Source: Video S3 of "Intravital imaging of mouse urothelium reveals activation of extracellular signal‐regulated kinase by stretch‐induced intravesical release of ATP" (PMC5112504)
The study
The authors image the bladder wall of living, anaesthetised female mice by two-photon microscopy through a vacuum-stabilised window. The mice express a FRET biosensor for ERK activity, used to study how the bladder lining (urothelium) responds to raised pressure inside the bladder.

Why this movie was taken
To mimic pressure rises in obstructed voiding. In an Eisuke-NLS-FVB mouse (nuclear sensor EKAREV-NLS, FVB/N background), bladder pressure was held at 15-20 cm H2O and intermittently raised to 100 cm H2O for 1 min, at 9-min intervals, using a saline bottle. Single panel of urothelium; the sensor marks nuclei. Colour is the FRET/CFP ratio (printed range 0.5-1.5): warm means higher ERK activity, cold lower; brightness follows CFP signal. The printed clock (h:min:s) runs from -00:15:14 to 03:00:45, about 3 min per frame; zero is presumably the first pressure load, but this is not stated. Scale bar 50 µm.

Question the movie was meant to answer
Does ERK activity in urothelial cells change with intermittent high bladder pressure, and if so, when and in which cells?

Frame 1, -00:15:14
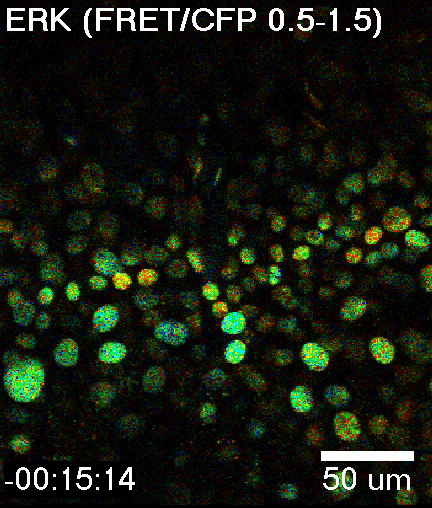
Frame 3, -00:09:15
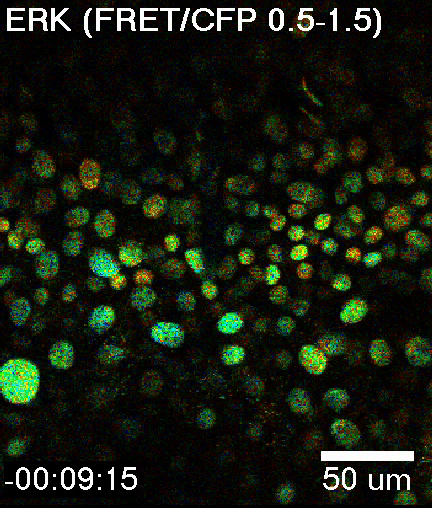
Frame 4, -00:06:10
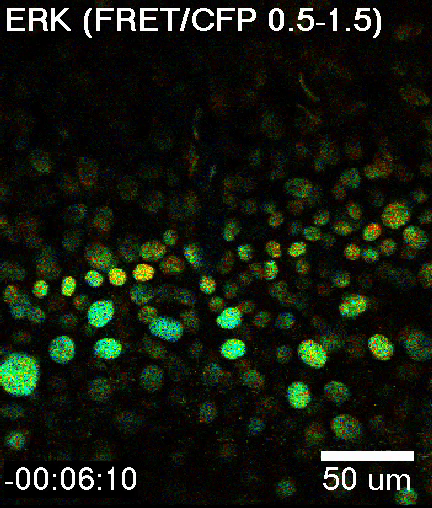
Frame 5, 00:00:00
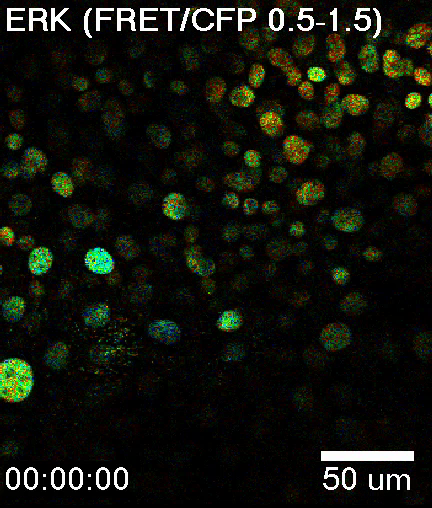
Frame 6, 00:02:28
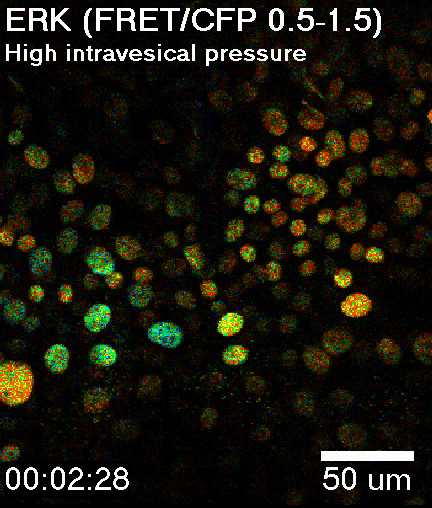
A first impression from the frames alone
The cells spread apart during the loading series and do not return when ERK activity does. Seen: the touching pair keeps its place, but trackable nuclei on both sides move away from it. By eye on the contact sheets, the spacing between the elongated nucleus and the large nucleus nearest the umbrella cell is flat over the first four frames. It is about 10% wider by 00:12-00:15, about 20% wider by 01:07-01:11, and about 30% wider at the end. The spacing from pair to elongated nucleus grows by nearly a fifth and also persists. Inference: the wall creeps or keeps filling, so cells become lastingly more spread while ERK returns to its starting ratio. ERK would then follow change in stretch, or adapt, and not report the stretched state itself. The notes treat displacement only as plane shift. A changing tilt of the wall, window suction or slow urine filling could also cause it.

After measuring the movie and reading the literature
Bladder lining stays spread after ERK activity falls
In one film of one mouse bladder given repeated pressure pulses, the nuclei of the lining spread to cover about a third more area and stayed spread for about 90 minutes after the pulses, while ERK signalling rose early and returned to its starting level.

The limits come first. This is one film of one field, with no unloaded mouse, no recorded volume and no z-stack over time. Whether the pressure pulses caused the spreading is untested.

The spreading itself is there. The nuclei named by the first reader separate as described: elongated nucleus to the nucleus beside the umbrella cell is 1.10 times baseline at 12-15 min, 1.22 at 71 min and 1.36 at the end. One part was overstated: pair to elongated nucleus reached 1.16 and fell back to 1.05-1.09. Of 13 other landmark spacings, 12 are wider at the end than before loading and one is back at baseline; 7 of 13 relax slightly after loading. Across the field, area is 12% larger at 15 min (108 nuclei), 33% at 91 min (79) and about 40% at the end (50 of 177, some dim). A search without chained tracking gives 1.16 by 1.16 at 91 min and no clear change after.

Simple artefacts fit poorly. Nuclei do not enlarge consistently and the scale bar is constant. Changing plane in the paper's z-stack alters scale by under 1%, and the same kind of fit finds the imposed stretch and release in Video S5. Rigid untilting would lengthen one direction only. Flattening of a curved wall is not excluded.

ERK behaves differently. The field-mean colour ratio peaks within 10 min, when area is up 10%, and is at baseline from about 106 min with area still up by 30% or more. The paper plots that ERK curve (Fig 3C) but gives internuclear distance only at 30 min of 60 cm H2O (Fig 4H).

The best explanation is a wall that takes up saline and stays distended at low pressure, with ERK following recent load or released ATP. Held pressure keeps ERK high (Fig 3F-G), which favours load over adaptation; cells held stretched show decline (Fig 5E), which favours adaptation. This film cannot choose. Transient ERK responses to strain steps are known in endothelial cells (PMC2930005), so this is a new setting for a known kind of behaviour.

The main evidence against a loading cause is that area rose 2% in 9 min before loading and nearly 4% more by time zero. Continued, that drift could supply over half of the rise. The deciding test is the same tracking, with z-stacks, in an unloaded bladder and after draining.

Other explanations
1. Drift unrelated to pulses (saline or urine entry, bladder relaxation under anaesthesia, window suction): about 35% as the main cause. For: pre-load rise. Against: only four frames; rate falls after loading, and direct fit of frames 34-63 is 1.01,1.01. Not excluded.
2. Tilt or curvature change: about 12%. Rigid untilting lengthens one direction only; both axes grew 14-18% and one axis alone would need about 30 degrees (inference). A flattening dome is not excluded without z-stacks.
3. Plane shift: about 5%. Changing plane in S2 alters scale by no more than 0.6%; frames 4 and 29 have the same brightness centroid (317, 316) yet differ by about 29% in area. S2 is another mouse and wall state.
4. Zoom or display scaling: below 3%. Scale bar 92-93 px throughout; nuclear area ratio 1.00 at frames 8-12, 1.03 at 27-30, 1.07 [0.97-1.11] at 32-36, 0.98 at 57-64.
5. Tracking error: below 3% for the spread at frame 34, about 15% for late growth beyond it.
6. For ERK only, adaptation to held stretch instead of load removal: about 30% as a main contributor. For: Fig 5E and S5 decline while stretch is held. Against: Fig 3F-G. This movie cannot separate them.

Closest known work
PMC5112504 (source, opened): same movie, same ERK curve, and spacing rise at 60 cm H2O. Left as new: the spacing time course, its persistence at low pressure and its mismatch with ERK, in one film.
PMC2930005 (passages opened), nearest outside paper: step changes in strain cause proportional transient ERK and JNK changes in cultured endothelial cells, so ERK follows strain change more than held strain. Differs: in vitro, other cell type, blots, imposed strain. The general idea is therefore known; only the bladder case in vivo is left.
Abstract openings only, not opened: PMC4944198 (stretch-released ATP and bladder compliance); PMC10511590 and PMC12060976 (ex vivo bladder stretch and compliance); PMC9862892 and PMC12386735 (luminal enzymes that clear ATP). The two bladder-creep searches with viscoelastic terms returned mainly other materials, so absence from print is weakly tested.

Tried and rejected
Plane shift, zoom, rigid tilt and mis-tracking as full explanations of the spread at frame 34. Nuclear growth with spreading: no consistent change. Not done: matching area steps to individual loads (load times are drawn only in Fig 3C; the pressure label stays on through frames 6-30); same-cell ERK against local strain; three-dimensional strain. Failed: automatic tracking of the umbrella nucleus (3 frames) and of the elongated nucleus (13 frames); the latter was measured by hand-seeded centroids.

